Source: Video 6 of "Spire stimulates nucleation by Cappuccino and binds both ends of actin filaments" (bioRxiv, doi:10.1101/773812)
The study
The authors use purified proteins to ask how two Drosophila actin nucleators, Spire (Spir) and the formin Cappuccino (Capu), build actin filaments. They attach the N-terminal half of Spir (SpirNT) to beads and film actin assembly by TIRF microscopy. No cells are present.

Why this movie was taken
It shows Spir beads without Capu, in conditions chosen so that individual filaments can be followed. A streptavidin bead of nominal 1 µm diameter (Flash Red dye, shown in green; bright spot) carries biotinylated SpirNT. Beads are attached to a biotin-PEG coverslip. The solution contains 1 µM actin, 20% labelled with Oregon Green (shown in magenta), and 1 µM S. pombe profilin. Single panel; the file opens with a text card. According to the legend, a white arrow marks a filament tracked for a kymograph. The printed clock, apparently min:s, reads 06:00 in the last usable frame. Frame interval and scale bar are not given.

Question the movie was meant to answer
How do individual actin filaments behave relative to a SpirNT-coated bead over time, including where they appear, how they grow and whether they associate with the bead?

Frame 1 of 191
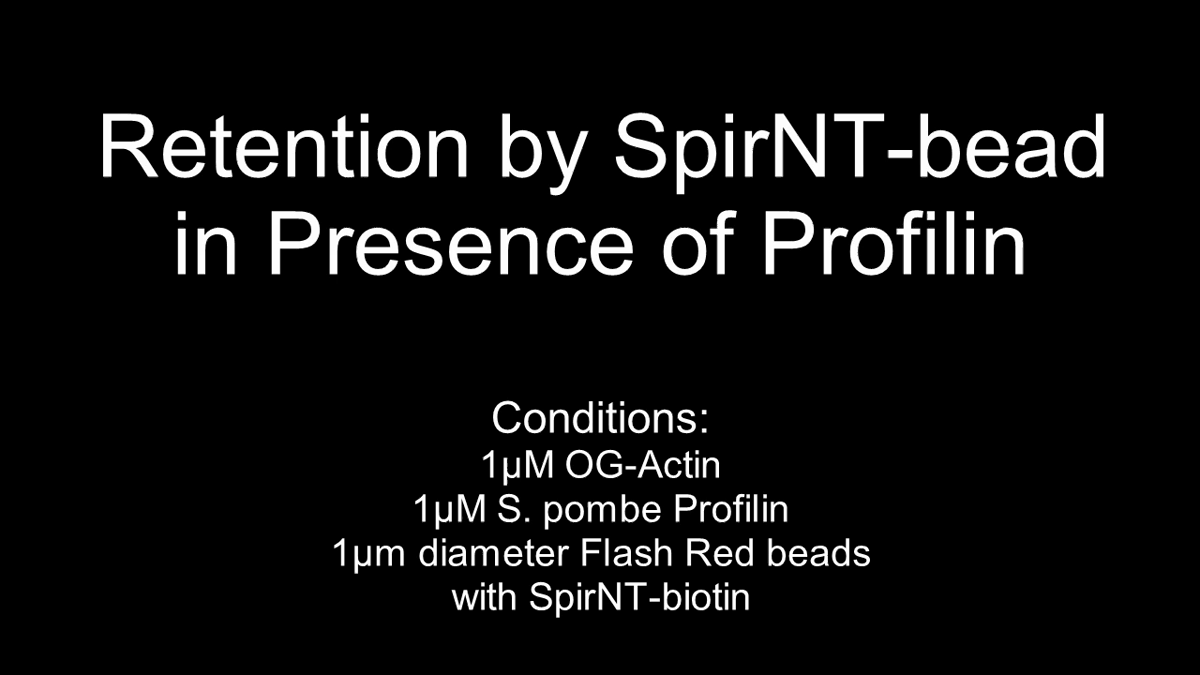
The system is a stripped-down actin nucleation machine: purified monomers, profilin and Spir immobilised on a bead, with no Capu and no cell. SpirNT carries the KIND domain, which binds Capu's tail, and four WH2 domains, each able to bind an actin monomer. In other work, clustering monomers this way seeds filaments, and Spir has also been reported to sever filaments and to bind barbed ends. Profilin binds the barbed face of monomers, so it suppresses spontaneous nucleation and pointed-end growth while still letting free barbed ends elongate. That should keep filaments sparse enough to follow singly.

The experiment asks whether filaments start on the bead or arrive from solution, which end contacts Spir, and how long contact lasts. A filament held by its pointed end should grow at its far, free barbed end. One held by its barbed end should either stall, if Spir caps it, or lengthen by adding subunits at the bead.

The actin's state cannot be read yet, because this frame is only a text card listing 1 µM actin, 1 µM S. pombe profilin and SpirNT beads. Its word "retention" is the authors' interpretation; no bead or filament is visible to test it.

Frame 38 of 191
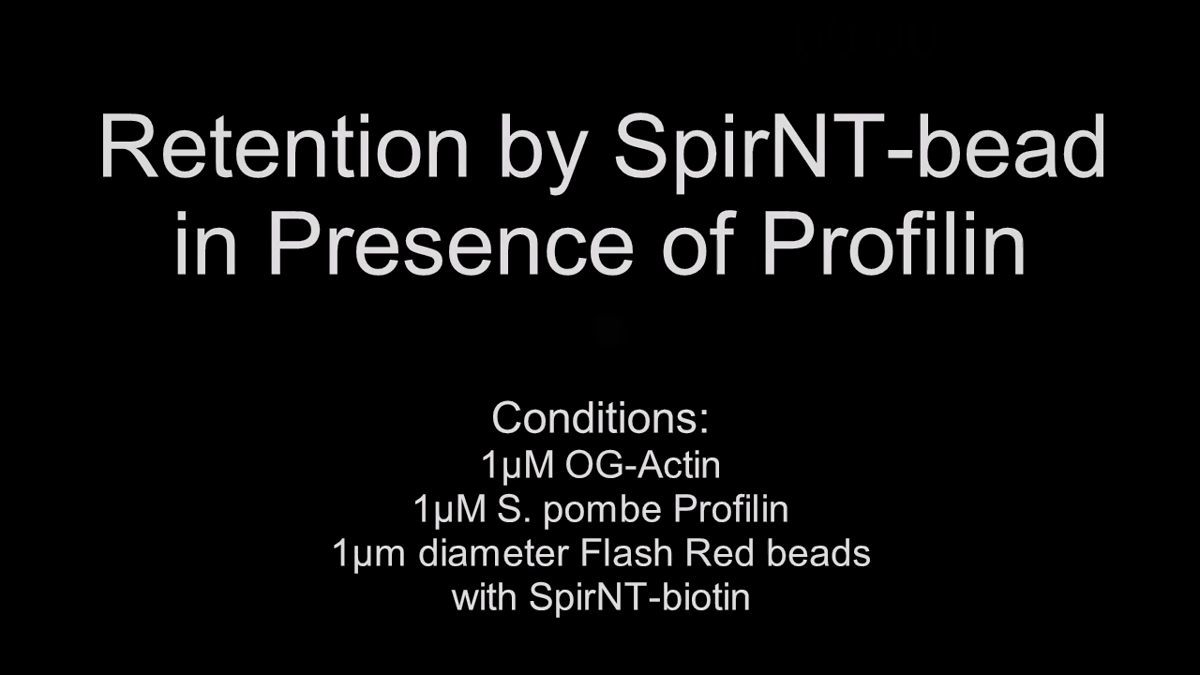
The actin has not been shown doing anything yet: the text card is only starting to dissolve into the first image, so these 37 frames are not reaction time and say nothing about nucleation or growth. A very faint spot emerging near the middle of the field is probably the SpirNT bead, but no filament can be made out beside it or elsewhere.

When the image clears, the first thing to check is whether actin is already on the bead. Polymerization in assays like this usually begins when actin is mixed in, somewhat before filming starts, so filaments present at the outset would have an unseen origin. Only filaments that appear during the recording can show whether Spir started them at its surface or captured them after they formed in solution.

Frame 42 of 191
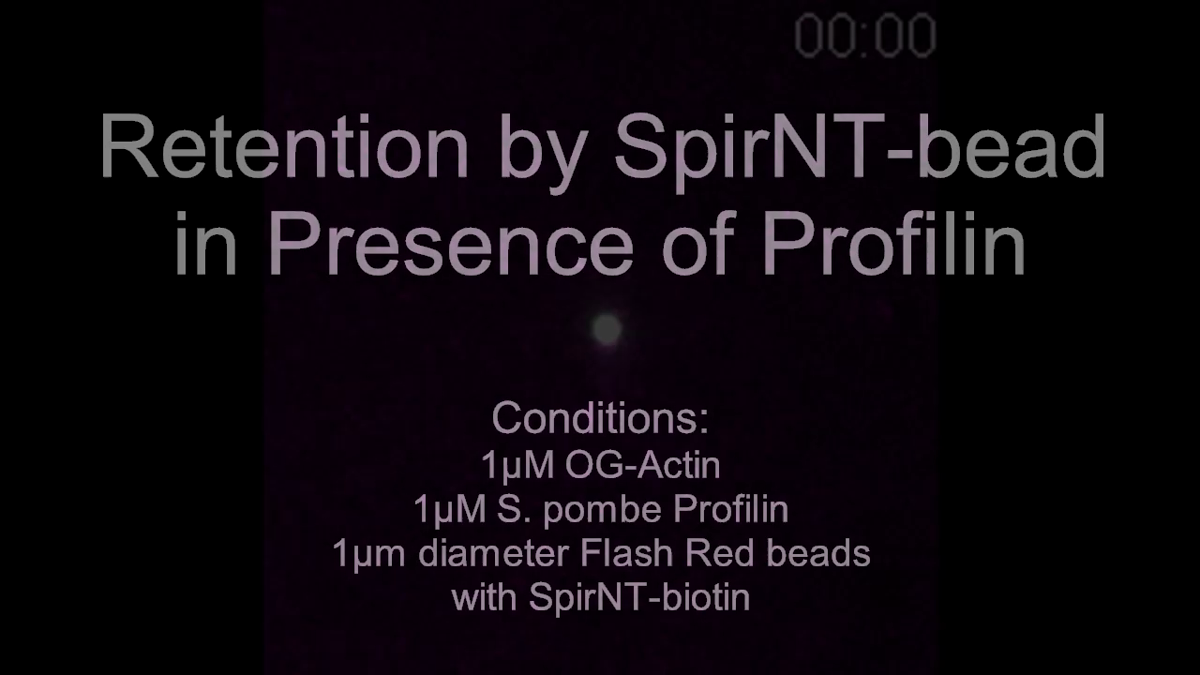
The reaction is now shown at its starting point: the clock reads 00:00 and a single SpirNT bead sits in a dim, fairly even actin haze. This confirms the earlier guess that the central spot was the bead. Its brightening and that of the haze come from the title dissolving into a single time point, so neither reports Spir activity or polymerization.

The haze is probably mostly unassembled Oregon Green actin diffusing through the thin TIRF layer, plus camera background. Free monomers move too fast to resolve, whereas subunits locked into a filament stay put and add up to a line. No such line can be made out beside the bead or elsewhere, but with the text still overlying a half-faded image, short or dim filaments could be hidden. Whether the bead already carries actin at time zero therefore remains open.

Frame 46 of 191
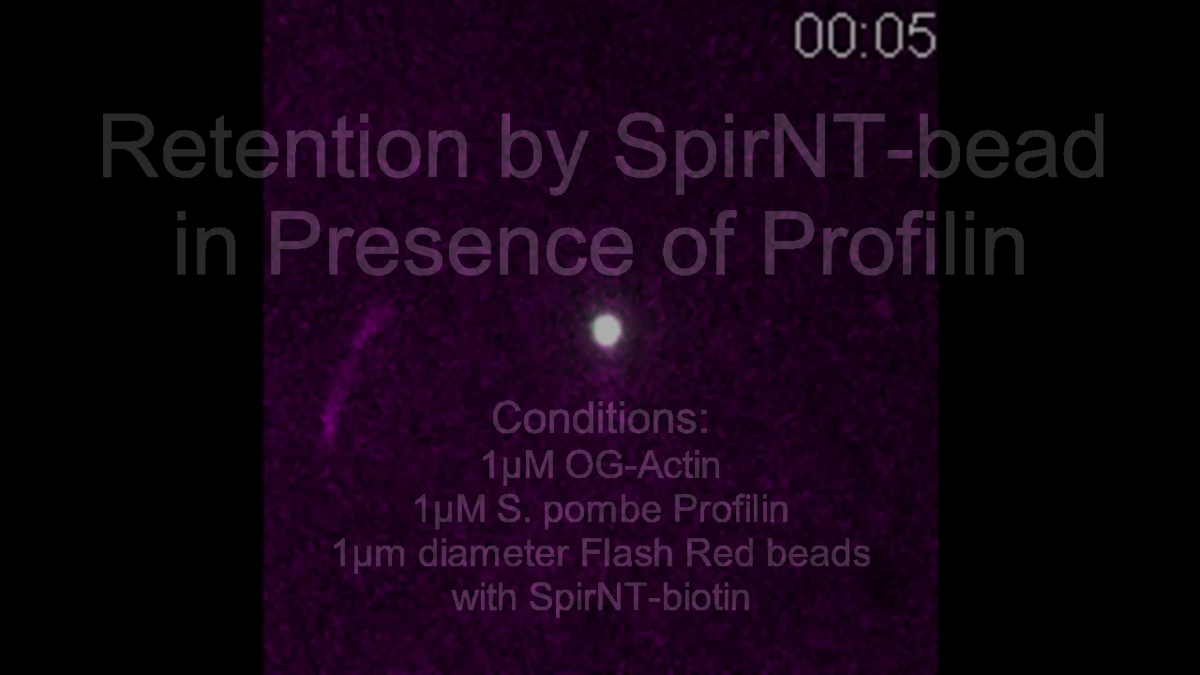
Actin is already polymerized in the solution: by 00:05 a gently curved filament, roughly five bead diameters long, lies well away from the SpirNT bead. It was not detectable at 00:00, even once the haze had begun to show. It cannot have grown there in five seconds, because at 1 µM actin a free barbed end typically adds about ten subunits per second, only 0.1–0.2 µm in that time. The filament probably assembled earlier and diffused into the TIRF layer, and its soft outline, especially at the end nearer the bead, fits a filament still moving or partly above the layer. Its origin is unseen, so it could have nucleated spontaneously or been released from another bead.

It does not touch this bead, so it says nothing yet about retention. Faint, diffuse actin signal just below the bead could be a loosely held filament or bead-associated glow, so my earlier "no line beside the bead" should stay provisional.

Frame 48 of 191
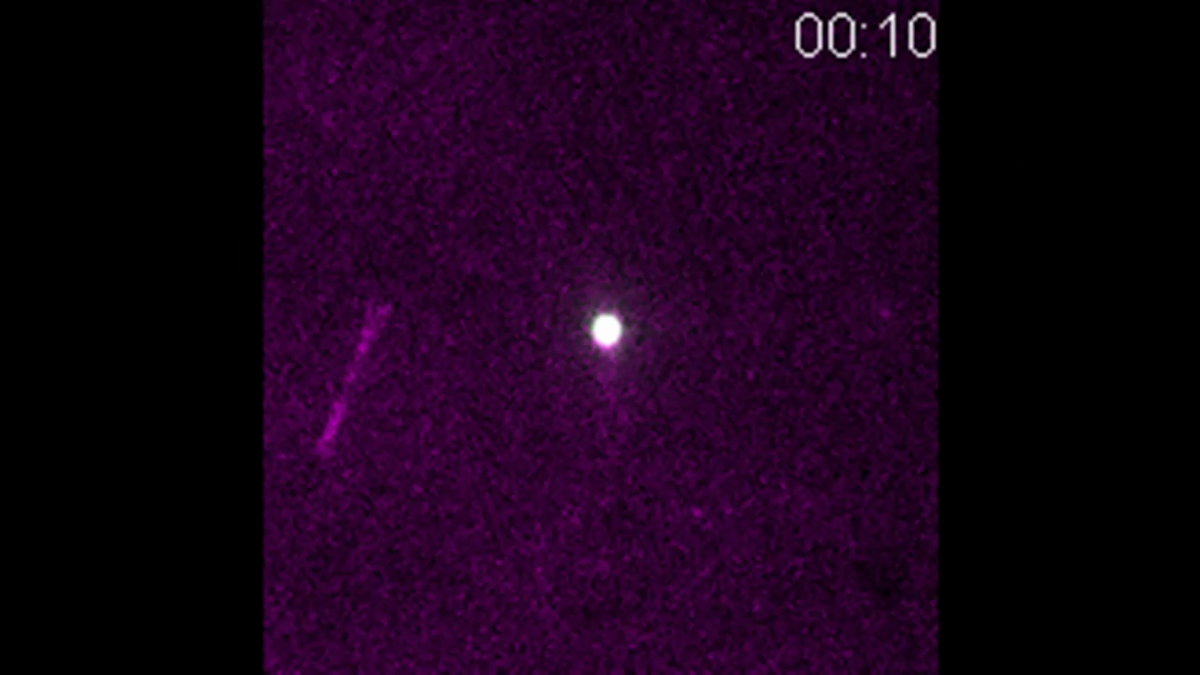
The free filament is flexing rather than growing: between 00:05 and 00:10 its curve straightens, while both ends stay close to where they were and its length remains roughly five bead diameters. Actin filaments are semiflexible, with a persistence length near 10 µm, so thermal bending of this size is expected. Any growth over five seconds would be too small to separate from it. A fully free filament this long would probably have drifted by micrometres, so surface contact or a crowded medium may be slowing it.

The SpirNT bead still has no actin that can be called a filament. A faint, tapering streak extends one to two bead diameters from its lower edge, on the same side as the haze at 00:05, but it keeps the same direction while the free filament visibly bends. A tethered filament should move at least as much as that, so the streak is more likely light scattered from the bead than Spir-held actin.

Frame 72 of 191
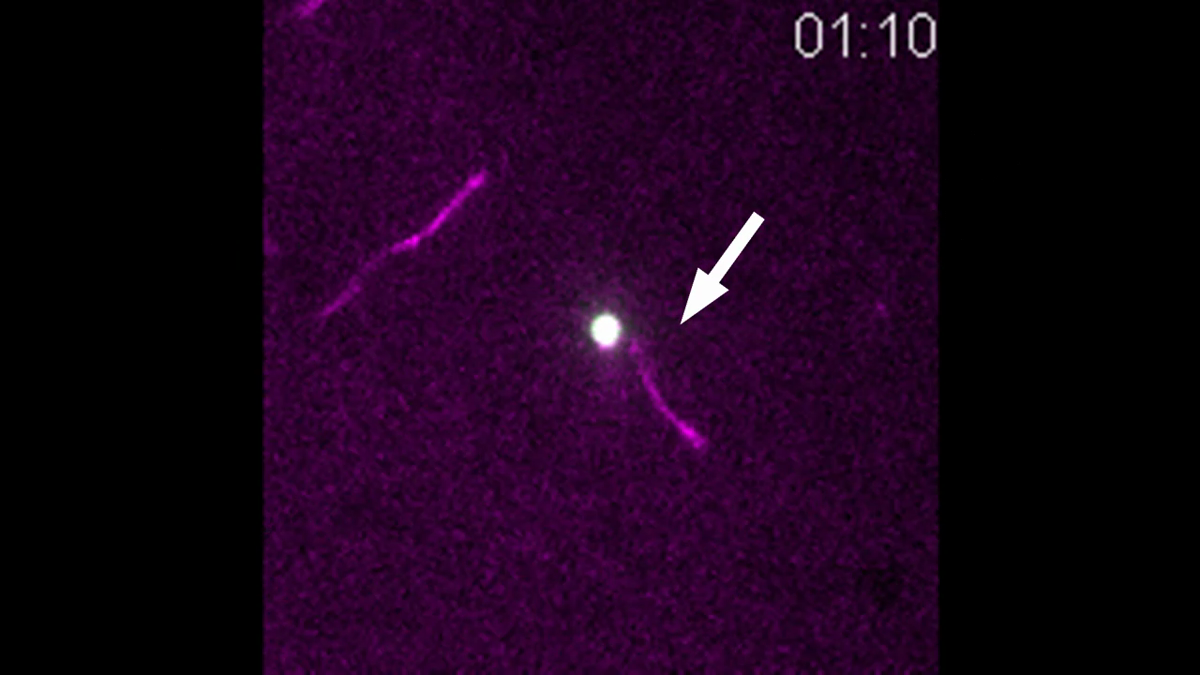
The SpirNT bead now has a filament associated with it. None is visible there at 00:50, yet by 00:55 about four bead diameters of actin run outward from the bead's edge, and by 01:10 the filament has swung around while its inner end stays at that edge. That pivoting suggests an end tether, though a few positions over 15 seconds cannot exclude chance proximity. Growing this much in five seconds would need over 200 subunits per second, so the filament was preformed, either captured from solution or already attached and swinging down into the TIRF layer. It could therefore have been nucleated earlier on the upper part of the bead, above the illuminated layer, without being seen. Which end is held remains unknown. The gap near the bead fits attachment above that layer.

The free filament lengthens from about five to seven or eight bead diameters over the minute. Using the bead's nominal size, that is very roughly ten subunits per second, as expected for a free barbed end.

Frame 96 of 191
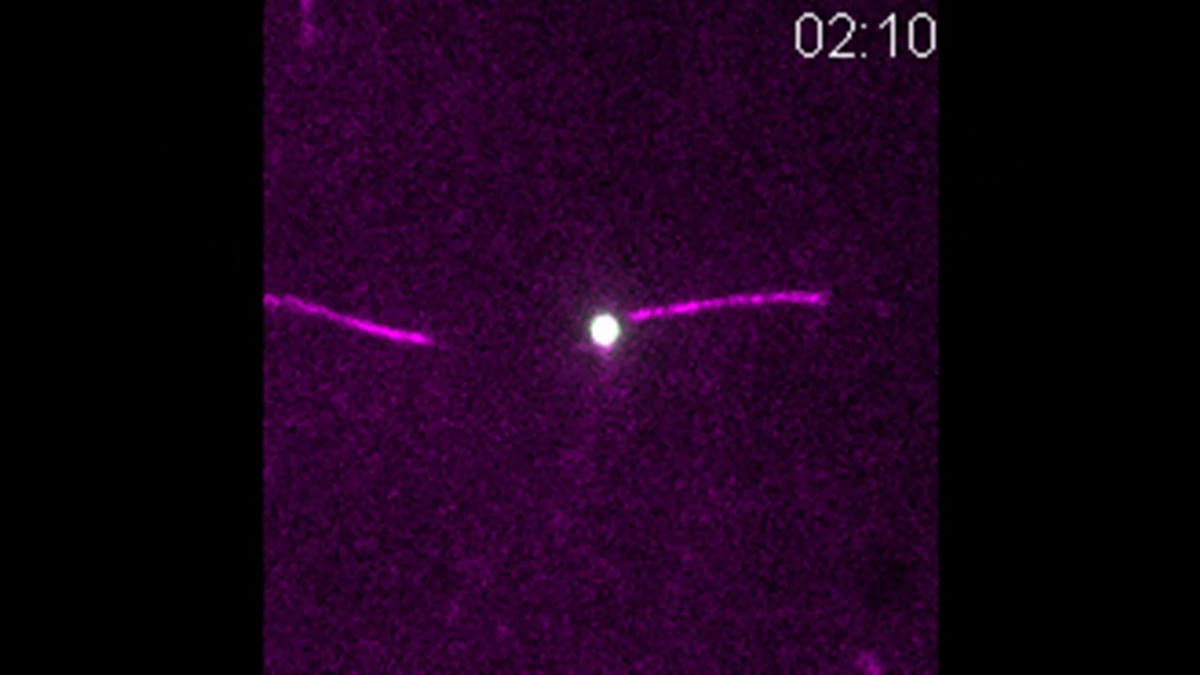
The SpirNT bead is holding one end of this filament while the filament keeps growing. From 01:10 to 02:10 the filament swings through roughly 60°, yet its inner end stays beside the bead, so the chance proximity I allowed for is now unlikely. The untethered filament drifts about five bead diameters over the same minute, which argues against lasting surface attachment and makes the bead the better explanation for the retention.

The held filament lengthens from about four to six bead diameters, very roughly ten subunits per second, although some early gain may be its inner part settling into the TIRF layer. That rate fits an elongating barbed end, since profilin suppresses pointed-end growth, so Spir is not stably capping this filament. The simplest arrangement is probably pointed end held and barbed end growing outward. Insertion at the bead is not excluded without a fixed mark along the filament, and nucleation versus capture remains open.

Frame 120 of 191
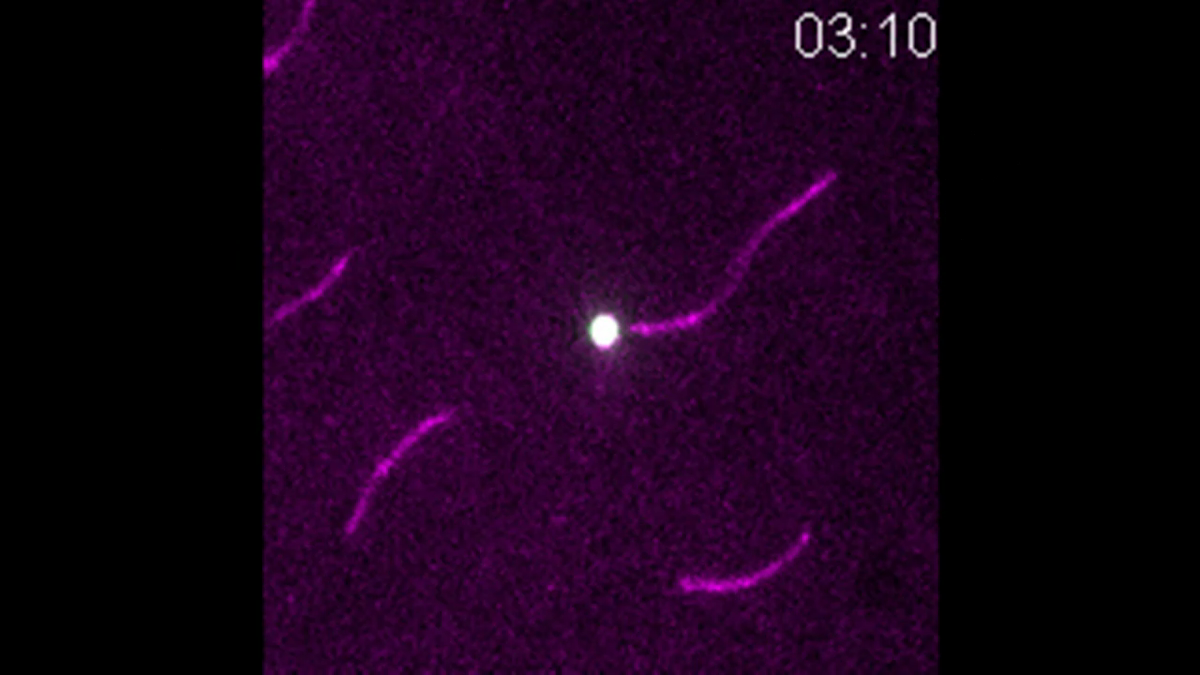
The SpirNT bead keeps hold of the same filament for another minute while it elongates, whereas untethered filaments drift and turn freely. The held filament flexes and briefly hooks at its outer part, but its inner end stays close to the bead, swivelling slightly around it, as expected for an end attachment that allows pivoting. It lengthens from about six to eight bead diameters, again very roughly ten subunits per second, so retention and growth continue together. A brighter patch about two diameters out and a dim stretch about three diameters out appear to keep their places while the tip advances. That favours subunits being added at the far end, and therefore a held pointed end, although bending and height changes blur these marks.

The long free filament probably breaks between 02:55 and 03:00: two shorter pieces replace it, then separate and reorient. Part of it lay beyond the field edge, so the lengths cannot be summed reliably and exchange with a filament drifting in is possible. Breakage far from the bead would argue against severing by immobilised Spir; light damage or bending is more likely. Another filament enters from the field edge, and no new one appears at the bead, so this interval provides no direct evidence for nucleation there.

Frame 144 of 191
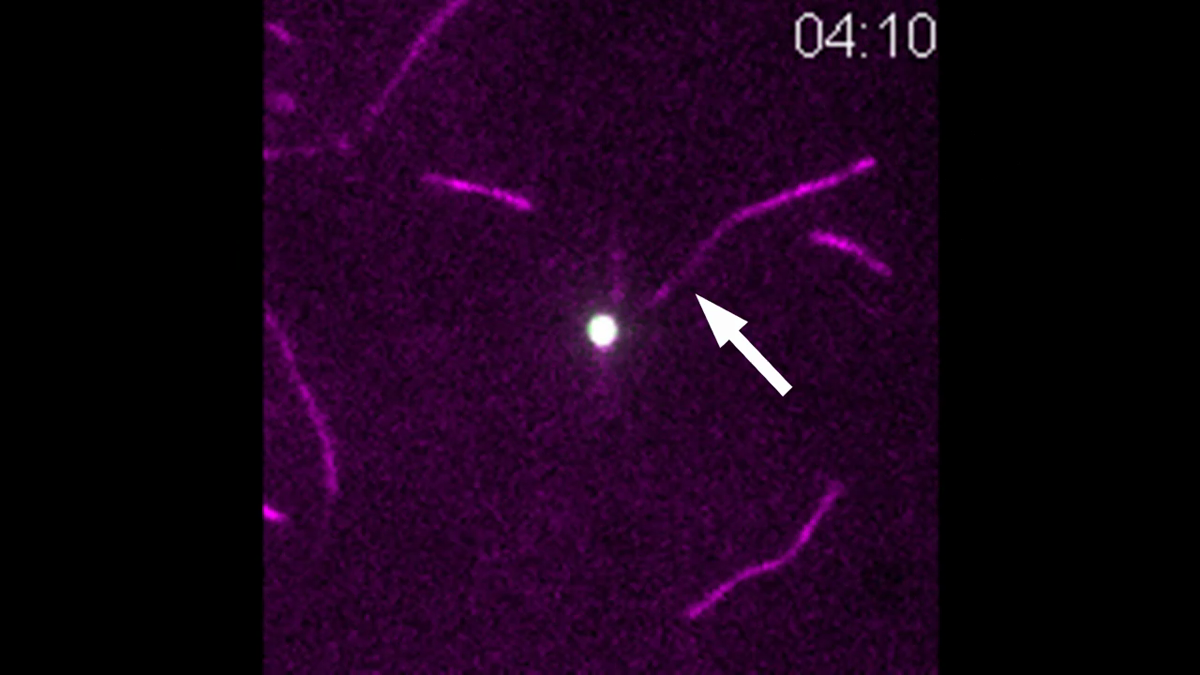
The SpirNT bead holds the same filament until at least 04:05 while it grows, but its attachment is unclear at 04:10. Through 04:05 the inner end stays near the bead as the outer part bends back and forth, and length rises by roughly one bead diameter to about nine and a half, most of it before 03:35; later growth slows or the tip partly leaves the TIRF layer. A brighter patch about two diameters from the bead's edge, with a dim stretch at about three, stays in place to within a fraction of a diameter while the tip moves outward. Insertion at the bead would have carried these marks outward with the tip, so growth is at the far end, and the held end is most likely the pointed one. At 04:10 the arrowed filament's dim inner part ends short of the bead but points back toward it; it has either risen out of the TIRF layer or just let go.

A short filament touches the held one at 03:25–03:30 like a branch, then separates, so this is a passing crossing; no branching factor is listed. A faint streak above the bead at 04:10 could be another filament, newly started, captured or swinging into view, but one time point cannot tell. A free filament gains about two diameters, a broadly similar rate.

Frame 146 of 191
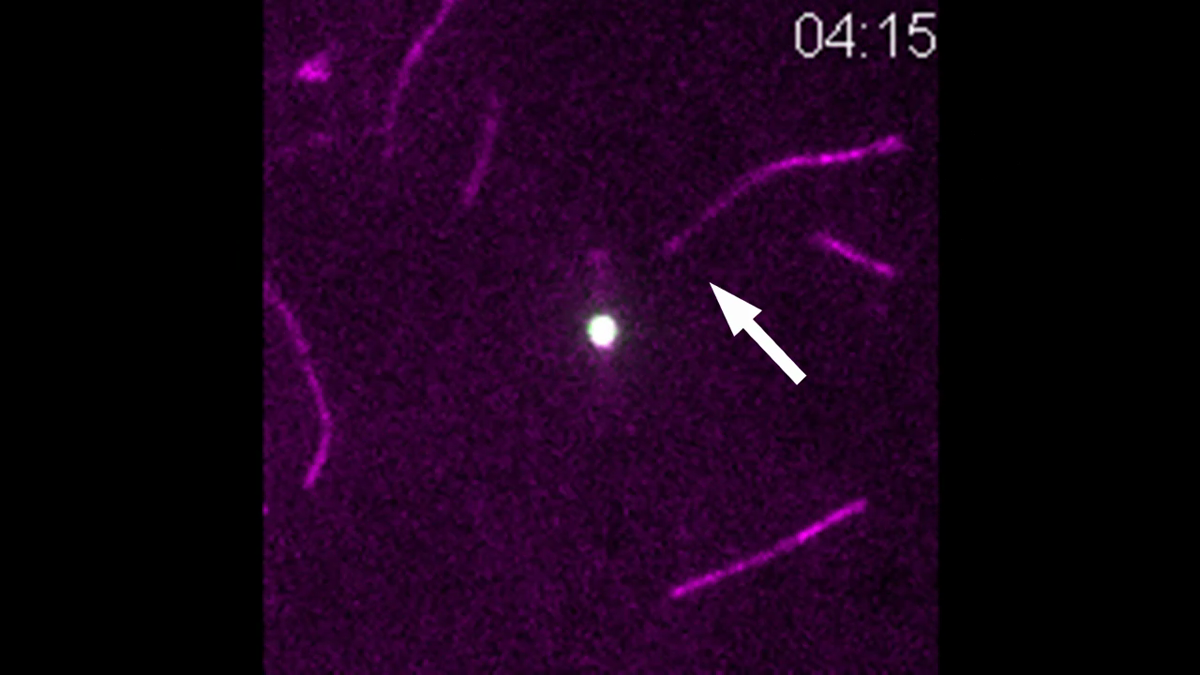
The arrowed filament has probably left the SpirNT bead. Between 04:10 and 04:15 its inner end goes from about one and a half to three bead diameters from the bead's edge, and its outer end shifts outward by about one diameter, while its visible length stays near eight to nine. Growth while tethered cannot easily explain this: spanning the widened gap would require roughly 100 subunits per second, ten times the rate seen so far. Hidden slack above the TIRF layer remains a weaker alternative, and lifting of the inner part alone would not move the outer end.

Retention therefore lasted about three minutes, consistent with a reversible Spir–actin contact, although a break close to the bead could look similar. The faint streak above the bead persists and its outer part shifts sideways, so it may be another filament or a remaining stub; scattered light is still possible, and its origin was not seen.

